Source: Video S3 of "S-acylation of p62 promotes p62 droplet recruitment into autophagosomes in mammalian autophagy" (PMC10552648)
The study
P62 gathers ubiquitinated proteins into liquid-like droplets that are cleared by autophagy. The authors study S-acylation, the reversible attachment of a long-chain fatty acid to cysteines, and ask what it does to p62 in cells and in purified systems.

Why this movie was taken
It is a cell-free test with giant unilamellar vesicles (GUVs), micrometre-wide artificial vesicles with a single lipid bilayer, tethered to a glass slide by biotin-streptavidin. The membrane contains rhodamine-PE (red). A synthetic peptide, p62 residues 279-300, labelled with FITC (green), is injected into the chamber. Left panel, labelled p62(279-300): unmodified peptide. Right panel, labelled p62(279-300)-palm: the same peptide conjugated to palmitate-maleimide, to mimic the acylated form. Laser scanning confocal time-lapse; the methods give continuous observation for 60 min, but no clock is printed and the frame interval is not stated. Scale bars 4 µm.

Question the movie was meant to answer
How is the green peptide distributed relative to the red vesicle membrane over time, and does this differ between the two forms of the peptide?

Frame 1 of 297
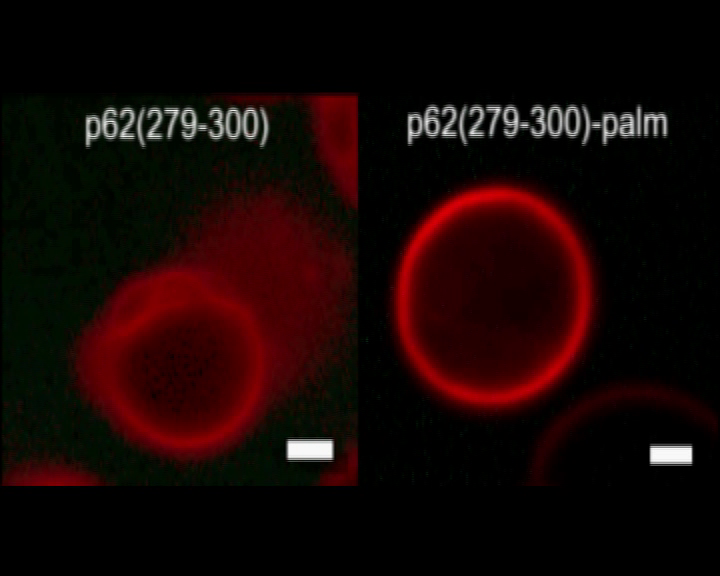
The system is a minimal membrane: one lipid bilayer closed into a vesicle, with no enzymes, receptors or other p62 domains, so any peptide that gathers on it must do so through its own affinity for lipid. In cells, p62 droplets are captured by the growing autophagosome membrane, helped by p62 binding to LC3. The study asks whether a fatty acid on p62's cysteines adds a direct hold on lipid. Palmitate-maleimide couples to cysteine thiols, so the conjugate mimics the acylated state, though through a stable bond that is not the natural reversible thioester. A 16-carbon chain would be expected to insert among the lipid tails, while the unmodified peptide would have only weaker side-chain contacts.

At this point neither membrane carries detectable peptide. Rhodamine-PE outlines both bilayers, without a FITC rim on either. The vesicle facing the palmitoylated peptide is smooth and round, with a second vesicle beside it; the one facing the unmodified peptide has extra membrane pressed against it and more out of focus behind. A very faint FITC haze surrounds the latter, possibly free peptide already in the bath, or simply higher detector gain. The bath around the other is dark, so the palmitoylated peptide has probably not yet arrived in detectable amounts.

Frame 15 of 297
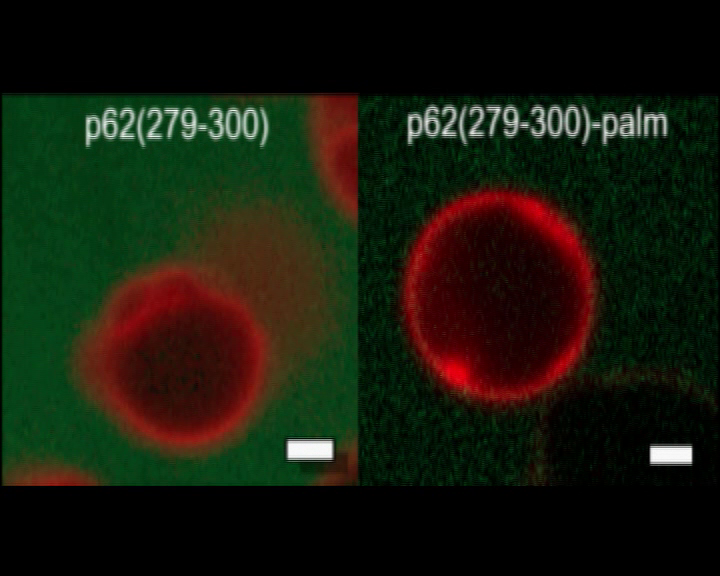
Both peptides are now reaching their vesicles, but neither yet shows a detectable hold on the membrane. The unmodified peptide brightens steadily throughout the bath, so the faint initial haze was probably its leading edge. It builds no FITC rim, and the vesicle lumen stays much darker than the bath: the bilayer is a barrier, and the peptide has no detectable hold on its surface.

The palmitoylated peptide arrives later and is still less than half as bright in solution, perhaps through lower delivery, self-association through its acyl chains, loss to surfaces, or different gain. FITC simply stops at the rhodamine-PE rim without exceeding the solution beside it, so palmitate insertion, if it has begun, is below what this signal can show. Both lumens on this side remain dark.

Rhodamine-rich patches also appear along this vesicle and shift around its edge, one becoming compact. They could be folded or adhering membrane, or a second layer lifting off the inner face; because they emerge while FITC shows no binding at all, peptide-driven remodelling is unproven.

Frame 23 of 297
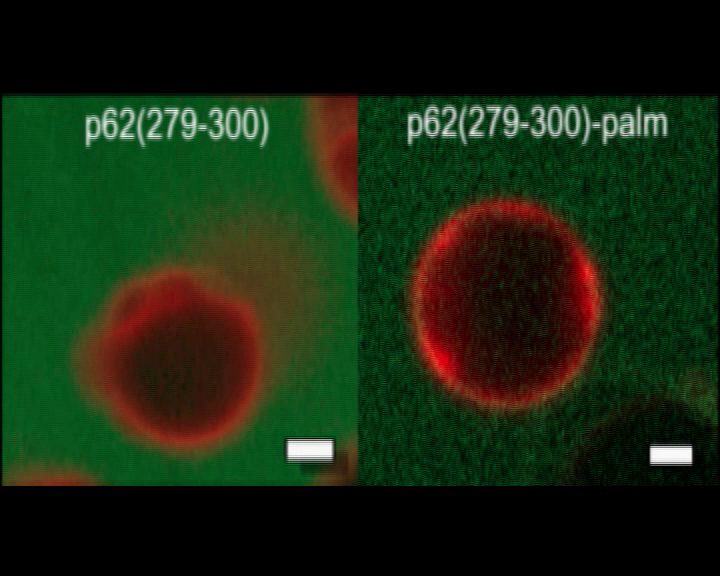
The palmitoylated peptide keeps accumulating in the bath, roughly doubling in signal, and may be starting to load onto the bilayer. FITC at the rhodamine-PE rim is now slightly above the adjoining solution, but only along the flank that faces the neighbouring vesicle and just beside it; over the far side of the vesicle it still does not exceed the bath. This could be the first acyl chains inserting, although it is close to noise. FITC looks strongest on the rim's outer side, but a bright bath meeting a dark lumen would look the same, so that does not identify the leaflet. A faint FITC patch also appears at the neighbouring vesicle's edge. The slight rise inside the main lumen could be out-of-focus light or noise, so it does not show leakage.

The unmodified peptide grows a little more concentrated in solution yet still forms no FITC rim. Despite more signal around it, its membrane gains nothing, so bath supply alone does not explain binding.

The rhodamine-rich patches travel the same way around the vesicle, roughly keeping their spacing, as the neighbour shifts away; a further patch appears between them. Rotation or drift in the injection flow is therefore likelier than peptide-driven remodelling.

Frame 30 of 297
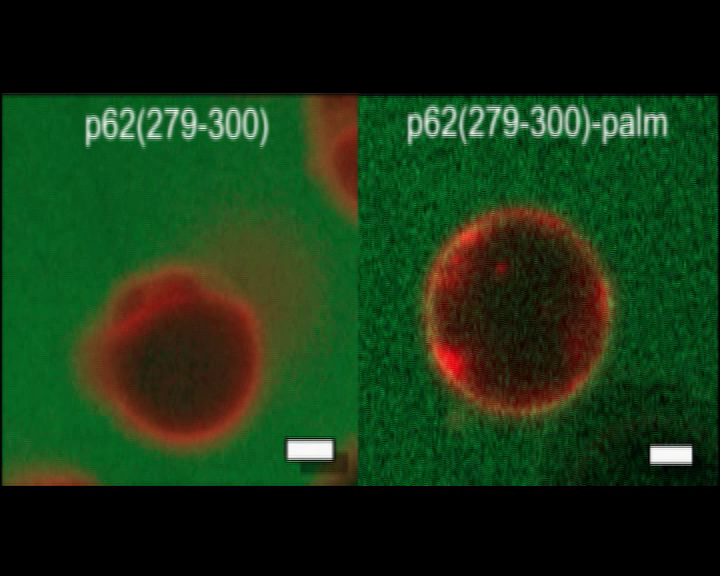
The palmitoylated peptide is now accumulating on the bilayer itself, though not yet all around. As its supply in the bath rises, a thin FITC layer stands about a fifth above solution on the flank that faces away from later debris and toward the neighbouring vesicle, with only a trace on the opposite flank. Along the upper rim, FITC still merely reaches the bath level. This fits palmitate beginning to hold peptide at the surface, with the signal still hidden by solution over much of the circumference. The lumen gains signal too but stays well below the bath, so the bilayer probably remains a barrier.

The unmodified peptide, still more abundant in solution by signal, changes little and forms no FITC rim.

The rhodamine-rich patches no longer travel together: one fades while another stays compact, which weakens my rotation-only reading. They lie mostly just inside the FITC layer and carry little FITC, and a small rhodamine spot now moves from near the rim into the lumen. They are probably enclosed membrane that the peptide cannot reach, moving through the focal plane. Peptide-driven budding remains possible but unproven.

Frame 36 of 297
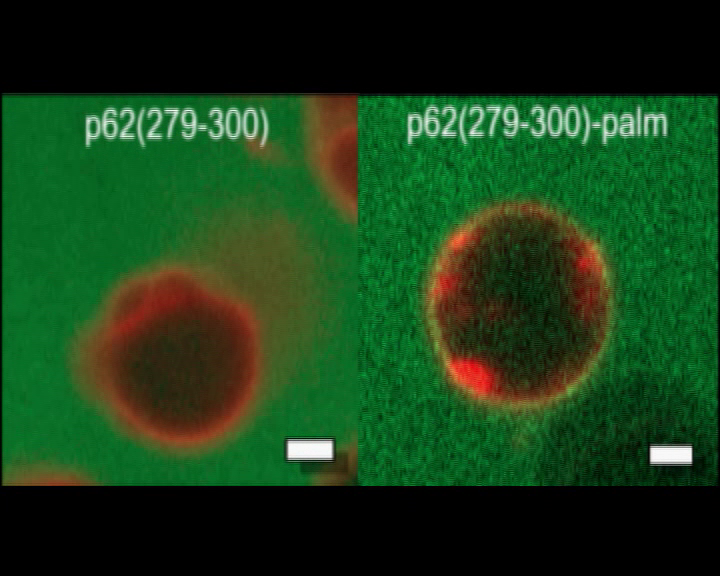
The palmitoylated peptide keeps loading onto the bilayer, and the FITC layer over the rhodamine-PE rim now spreads over more of the circumference, though the upper rim still does not clearly exceed the bath. The bath brightens as well, so enrichment over solution is still modest even on the best-loaded flank. This fits acyl chains continuing to partition into the membrane as supply rises. The lumen brightens in step with the bath but stays at well under half its level, so the membrane still holds as a barrier.

Several small rhodamine spots come and go inside the lumen from one frame to the next, while the largest patch stays at the rim, shifts slightly along it and ends as a compact lump bulging inward. None carries obvious FITC, although the outer rim does. Membrane folded in from the loaded surface should bring peptide with it, so small vesicles already enclosed in the GUV, moving through the focal plane, remain likelier than peptide-driven budding.

The unmodified peptide still surrounds its vesicle without a FITC rim. The two baths now have nearly the same signal, so the difference at the membrane is no longer clouded by unequal supply.

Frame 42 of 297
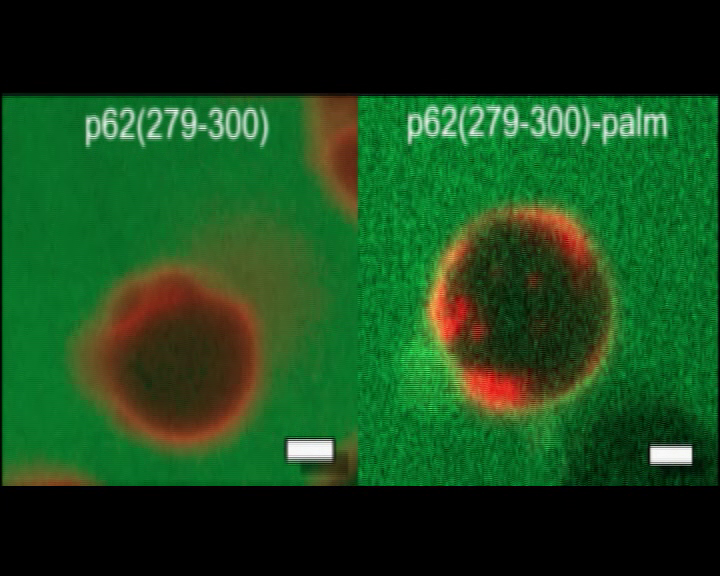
The palmitoylated peptide stays on the bilayer while more arrives from solution. Its FITC layer persists along part of the rhodamine-PE rim, but the bath has brightened about as much, so enrichment over solution has not clearly grown. The lumen stays well below the bath, and the barrier still appears intact.

A diffuse FITC cloud also appears just outside the vesicle late in the interval, with little rhodamine in it. This is probably peptide clustered through its acyl chains, or a loaded structure out of focus; whether it will join the membrane is not yet known.

Inside, rhodamine-rich membrane gathers at the inner face: besides the large patch, which shifts back and forth along the rim, thick new patches collect on the upper flank and on the flank beside the cloud. Distinct rhodamine spots change position from frame to frame without carrying obvious FITC. Such mobility supports small enclosed vesicles, free or loosely attached to the inner face, more than buds drawn from the peptide-coated surface.

The unmodified peptide remains in solution with no FITC rim, so its weak affinity for this membrane has not visibly changed.

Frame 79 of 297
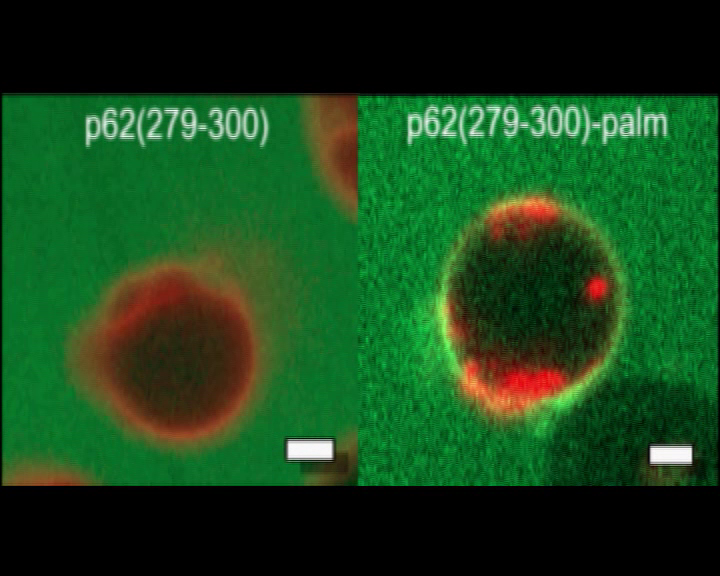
The palmitoylated peptide has now built a FITC rim that stands above solution along much of the bilayer, while the bath changes far less than before. Enrichment over solution, modest earlier, is therefore growing, as expected if acyl chains hold the peptide in the outer leaflet. The lumen stays dark, so the barrier persists.

The FITC cloud outside sharpened into a hollow ring against the vesicle, then faded, probably leaving focus. That makes a solid peptide cluster less likely: it may be a small, heavily loaded vesicle, though its scant rhodamine also allows a peptide-rich shell. It did not visibly fuse. FITC also concentrates near the contact with the neighbouring vesicle.

The large patch resolves into an inner rhodamine layer without FITC, lying beneath an outer layer that carries both. Together with mobile, FITC-free spots in the lumen, this supports enclosed membrane shielded from peptide.

The unmodified peptide still forms no FITC rim.

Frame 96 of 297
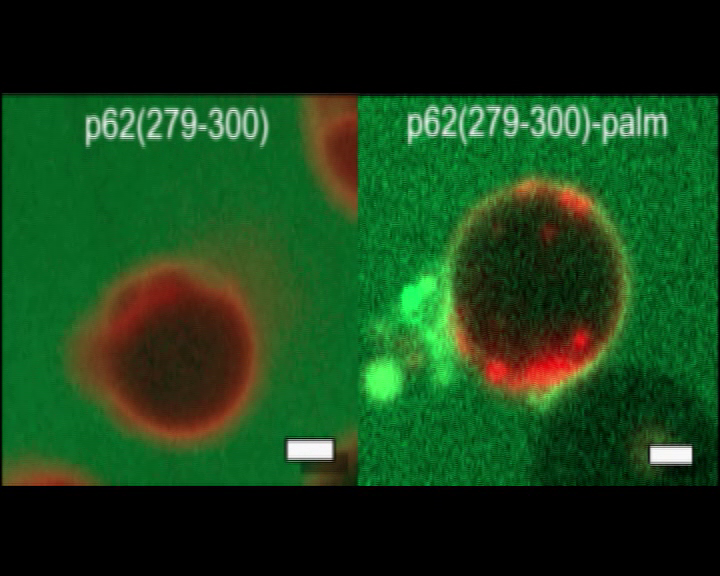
The palmitoylated peptide keeps its hold on the bilayer, but the main change is beside it. Intensely FITC-rich bodies appear abruptly against the vesicle's flank, where only a faint haze lay before. Several look filled and carry little rhodamine, with a weak rhodamine patch among them. They are probably peptide assembled through its acyl chains, perhaps with some lipid, so my earlier leaning against solid clusters now looks too strong. Because they arrive so suddenly, as the vesicle also shifts slightly, they more likely drifted into view than grew on this membrane. They touch or nearly touch the FITC rim, but nothing shows them delivering peptide to it: the rim is not clearly brighter.

The lumen stays dark, with mobile rhodamine spots lacking obvious FITC. By contrast, a spot that comes and goes within the neighbouring vesicle's outline carries both labels; it may be loaded membrane above or below that vesicle, or enclosed within it.

The unmodified peptide shows neither a rim nor such bodies.

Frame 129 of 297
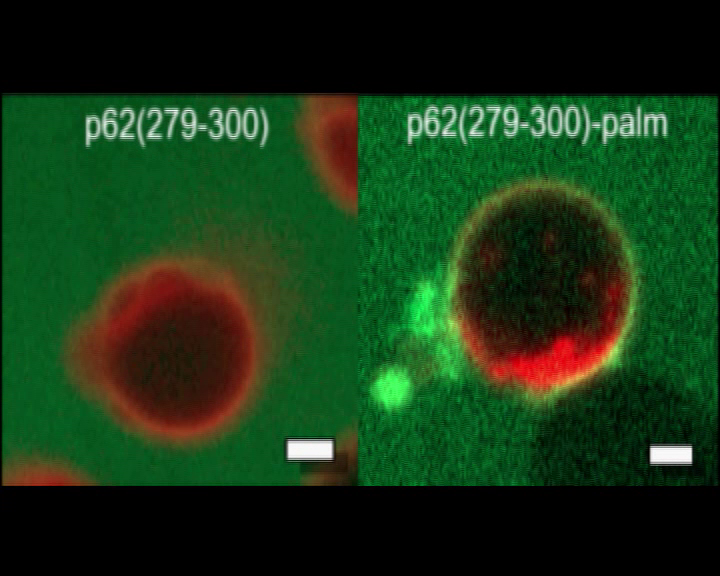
The palmitoylated peptide is now held stably on the bilayer. Its FITC rim stays continuous although the bath dims by about a sixth, so its margin over solution is kept on the upper side and widens somewhat on the flank. This fits a lipid anchor retaining peptide at the membrane, with loading slowing. The lumen stays dark, and the membrane is still a barrier.

The vesicle also flattens against its neighbour. Early in the interval their curved contact straightens into a bright FITC line with a point at one end, as expected if two soft vesicles press or adhere; neither visibly fuses.

The inner rhodamine-rich membrane redistributes. The patch on the upper flank slides down along the rim and joins a thickening crescent near the neighbouring vesicle, while separate spots wander through the lumen. The bilayer it leaves behind is thin and evenly labelled with both dyes. Most of the crescent lacks FITC and lies inside the peptide layer, again favouring enclosed vesicles collecting against the inner face over peptide-driven folding.

The FITC-rich bodies remain beside the vesicle, shifting only slightly, so they are probably adhering. They do not visibly spread into the rim.

The unmodified peptide still forms no rim; its bath dims by a similar fraction, perhaps through bleaching.

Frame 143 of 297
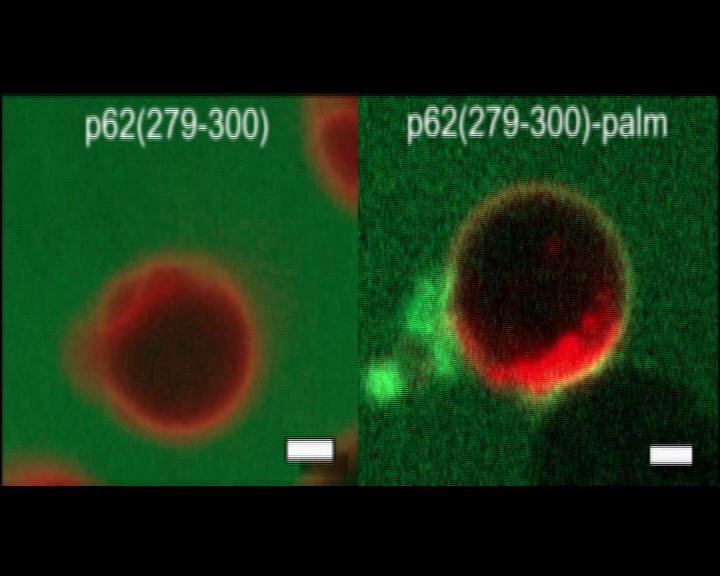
The palmitoylated peptide keeps its hold on the membrane without visibly loading further. The bath loses nearly a third of its FITC signal and the adhering bodies dim as well, while the rim falls less and keeps a similar margin over solution. Rhodamine along the cleared rim is almost unchanged, so defocus is an unlikely cause; falling free peptide, FITC bleaching or a detector drift could each contribute, and peptide leaving the bilayer is not needed to explain it. The lumen darkens along with the bath, so the little signal there was probably out-of-focus light and the barrier still holds.

Inside, the rhodamine-rich membrane now resolves into separate round bodies, with apparent widths of roughly 1.3 to 2.3 µm. Some cross the lumen; others then line up like beads against the inner face, extending the crescent along the flank. None carries obvious FITC, which strengthens the case for enclosed vesicles that peptide cannot reach.

A small FITC-rich particle appears outside, near the contact between the two vesicles, is next seen closer to the rim, then vanishes. It probably drifted through the focal plane, since the rim nearby does not clearly brighten.

The unmodified peptide still fills the bath without forming a rim.

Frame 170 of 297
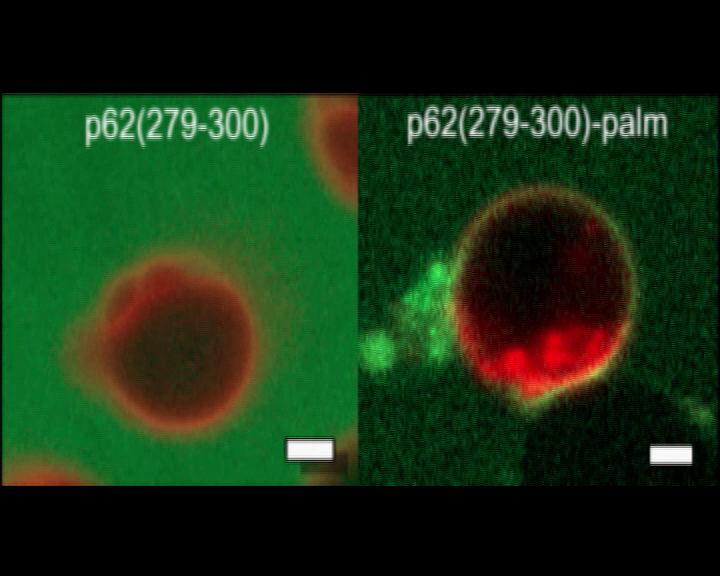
The palmitoylated peptide stays on the bilayer while the surrounding solution loses about another third of its FITC signal, so the rim stands out more clearly even though it does not brighten: it is now about 1.6 times the bath on the upper side and twice it on the flank. A lipid anchor that lets go only slowly would do this as free peptide is depleted or bleached. The unmodified peptide's bath brightens by about a fifth, so the dimming I put down to bleaching there was probably intensity drift; that peptide still forms no rim.

The palmitoylated vesicle remains flattened against its neighbour, and FITC is concentrated along the straight contact and at its pointed edge, which briefly draws out further before shortening again. Two peptide-coated membranes lying together could sum their signal there; pressing or adhesion would hold the contact straight, and neither vesicle visibly fuses.

Inside, rhodamine-rich bodies cross the dark lumen and the crescent loosens into rounded lumps without obvious FITC, as expected of enclosed vesicles rather than a folded wall. The FITC-rich bodies outside stay clustered at the flank and look granular, without spreading into the rim.

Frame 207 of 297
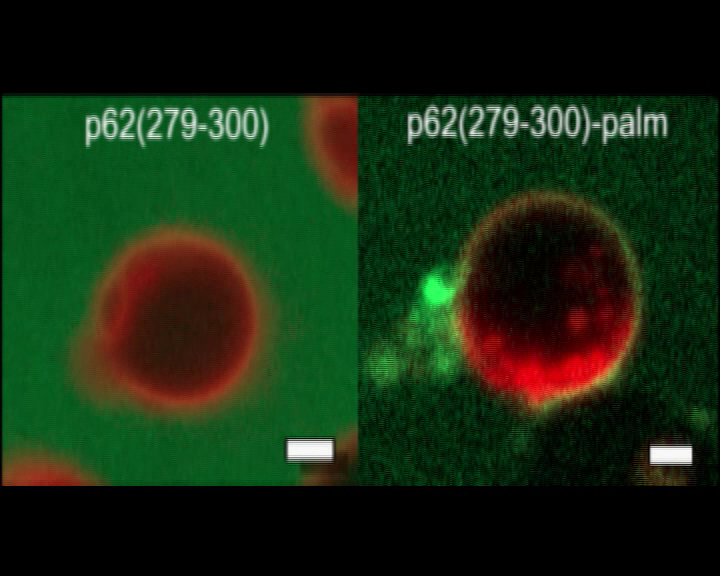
The palmitoylated peptide remains anchored to the bilayer without visibly loading further: its FITC rim stays continuous at an unchanged level above a bath that has also stopped dimming, around a lumen that is still dark. Such a steady rim fits slow exchange of an acyl anchor with solution. Beside it, one FITC-rich body brightens unevenly and becomes compact against the rim, while the more distant bodies fade late. Peptide may be coalescing there through its acyl chains, but a body moving into focus as others leave it would look the same. The adjoining rim gains no spreading FITC, so the contact shows no delivery into the bilayer.

The flattened contact with the neighbour turns and bulges outward very slightly, leaving a small point, but stays closely apposed. Pressing or adhesion is therefore adjustable, and there is still no fusion. Enclosed rhodamine-rich bodies still cross the lumen, while the crescent packs more evenly along the inner face, without obvious FITC.

The unmodified peptide's bath dims, through bleaching or intensity drift. Its vesicle shifts abruptly and the attached membrane rearranges, yet no newly exposed edge acquires a FITC rim.

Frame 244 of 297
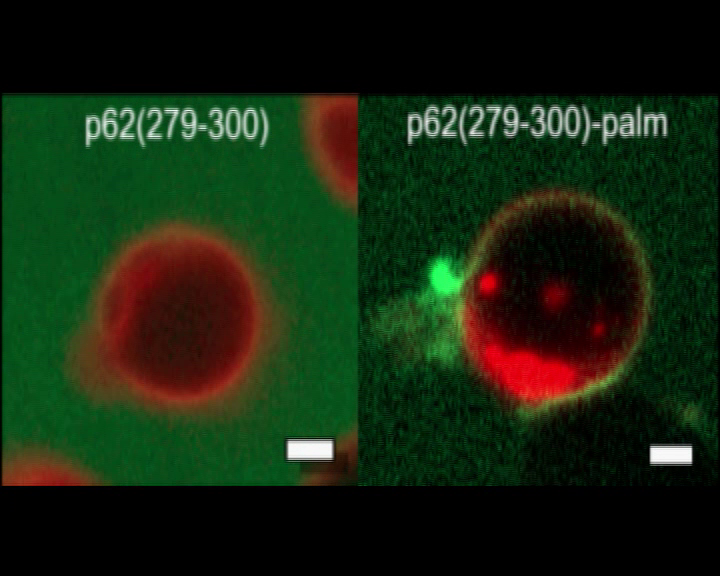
The palmitoylated peptide stays on the outer leaflet as the enclosed membrane rearranges beneath it. The rhodamine-rich crescent withdraws from the flank facing the neighbouring vesicle and gathers into a compact heap near the pointed contact. The bilayer it uncovers keeps a continuous FITC layer, most distinct along the contact, so peptide and inner membrane move independently. This again favours enclosed vesicles settling or clustering against the inner face. Others still wander through the dark lumen without obvious FITC.

The compact FITC-rich body stays bright and seems joined to the rim by a narrow contact. When the vesicle shifts late on, this body shifts with it, which suggests real adhesion and not chance overlap. The more distant bodies blur, probably leaving focus. Even with lasting contact, the neighbouring rim does not brighten, so peptide in the body is either held tightly or transfers too slowly to see.

The unmodified peptide's bath dims slightly more, and its membrane still forms no FITC rim.

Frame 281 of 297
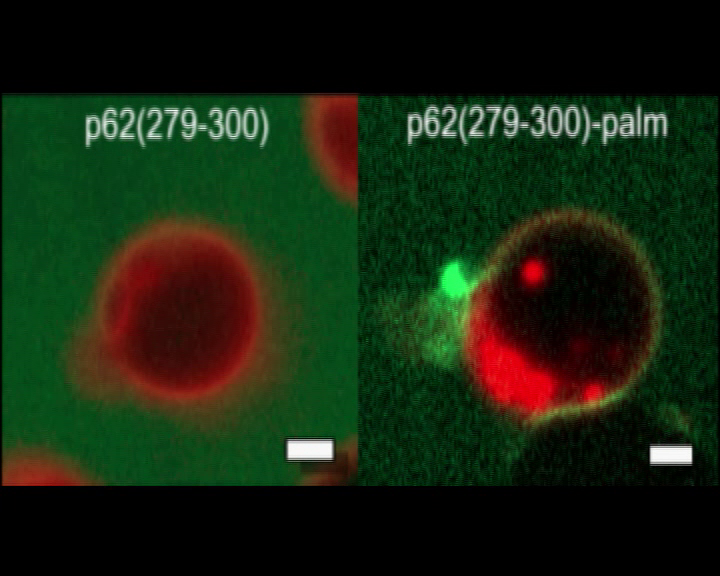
The palmitoylated peptide stays anchored through another shift of its vesicle, with no visible further loading or release. Its FITC rim remains continuous wherever the rhodamine-rich heap does not mask it, and the lumen stays dark, so both the lipid anchor and the barrier persist late in the recording. FITC remains most distinct along the contact with the neighbouring vesicle, which stays nearly straight while it swings to a new angle. Two soft, peptide-coated membranes pressed together could sum their signal there, without any extra binding; no fusion is visible.

The compact FITC-rich body follows the vesicle sideways, by about 1 µm, and keeps its narrow link to the rim, which supports adhesion. It does not follow the vesicle's larger movement toward the neighbour, about 1.5 µm, so its attachment ends farther around the rim: either the link slides along a fluid membrane or the vesicle turns beneath it. No FITC spreads from the body into the bilayer.

Inside, the rhodamine-rich heap creeps away from that contact along the inner face, in the same sense as the body's shift around the rim, so part of its movement may be the vesicle turning. Bright spots come and go in the lumen, still without obvious FITC, as expected of enclosed vesicles.

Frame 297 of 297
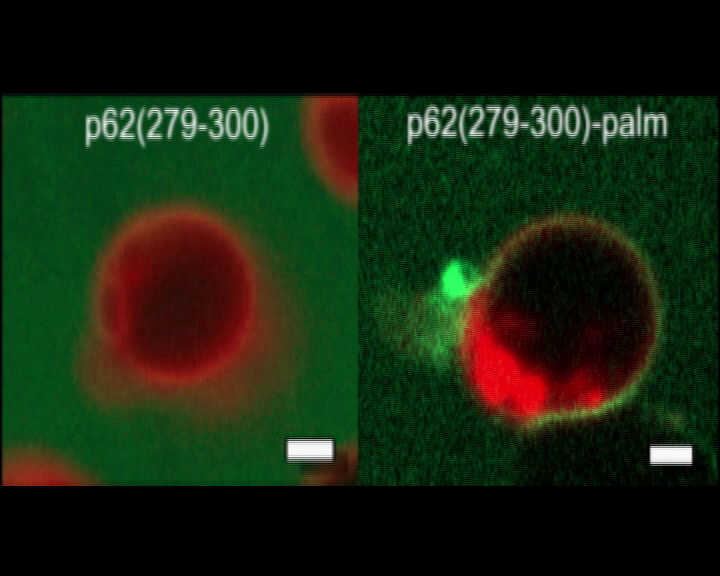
The palmitoylated peptide ends the recording still anchored to the bilayer, with no visible further loading or release. Its FITC rim stays above solution and is clearest along the contact with the neighbouring vesicle, while the lumen remains dark. The FITC-rich body keeps its narrow link without feeding the rim. Inside, bright rhodamine spots appear, move and fade within a few frames, and the heap shows distinct rounded lobes, as expected of clustered enclosed vesicles.

The unmodified peptide still forms no rim, even as its vesicle drifts late on and the attached membrane shifts with it.

The two forms therefore differ throughout: one stays in solution, the other gathers modestly on the outer surface. With no LC3 or other protein present, the fatty acid probably supplies the hold on lipid. In cells, acylation might likewise help p62 droplets engage autophagic membrane, but this short peptide cannot show that. One main vesicle per condition and unequal bath signals also limit quantitative comparison.

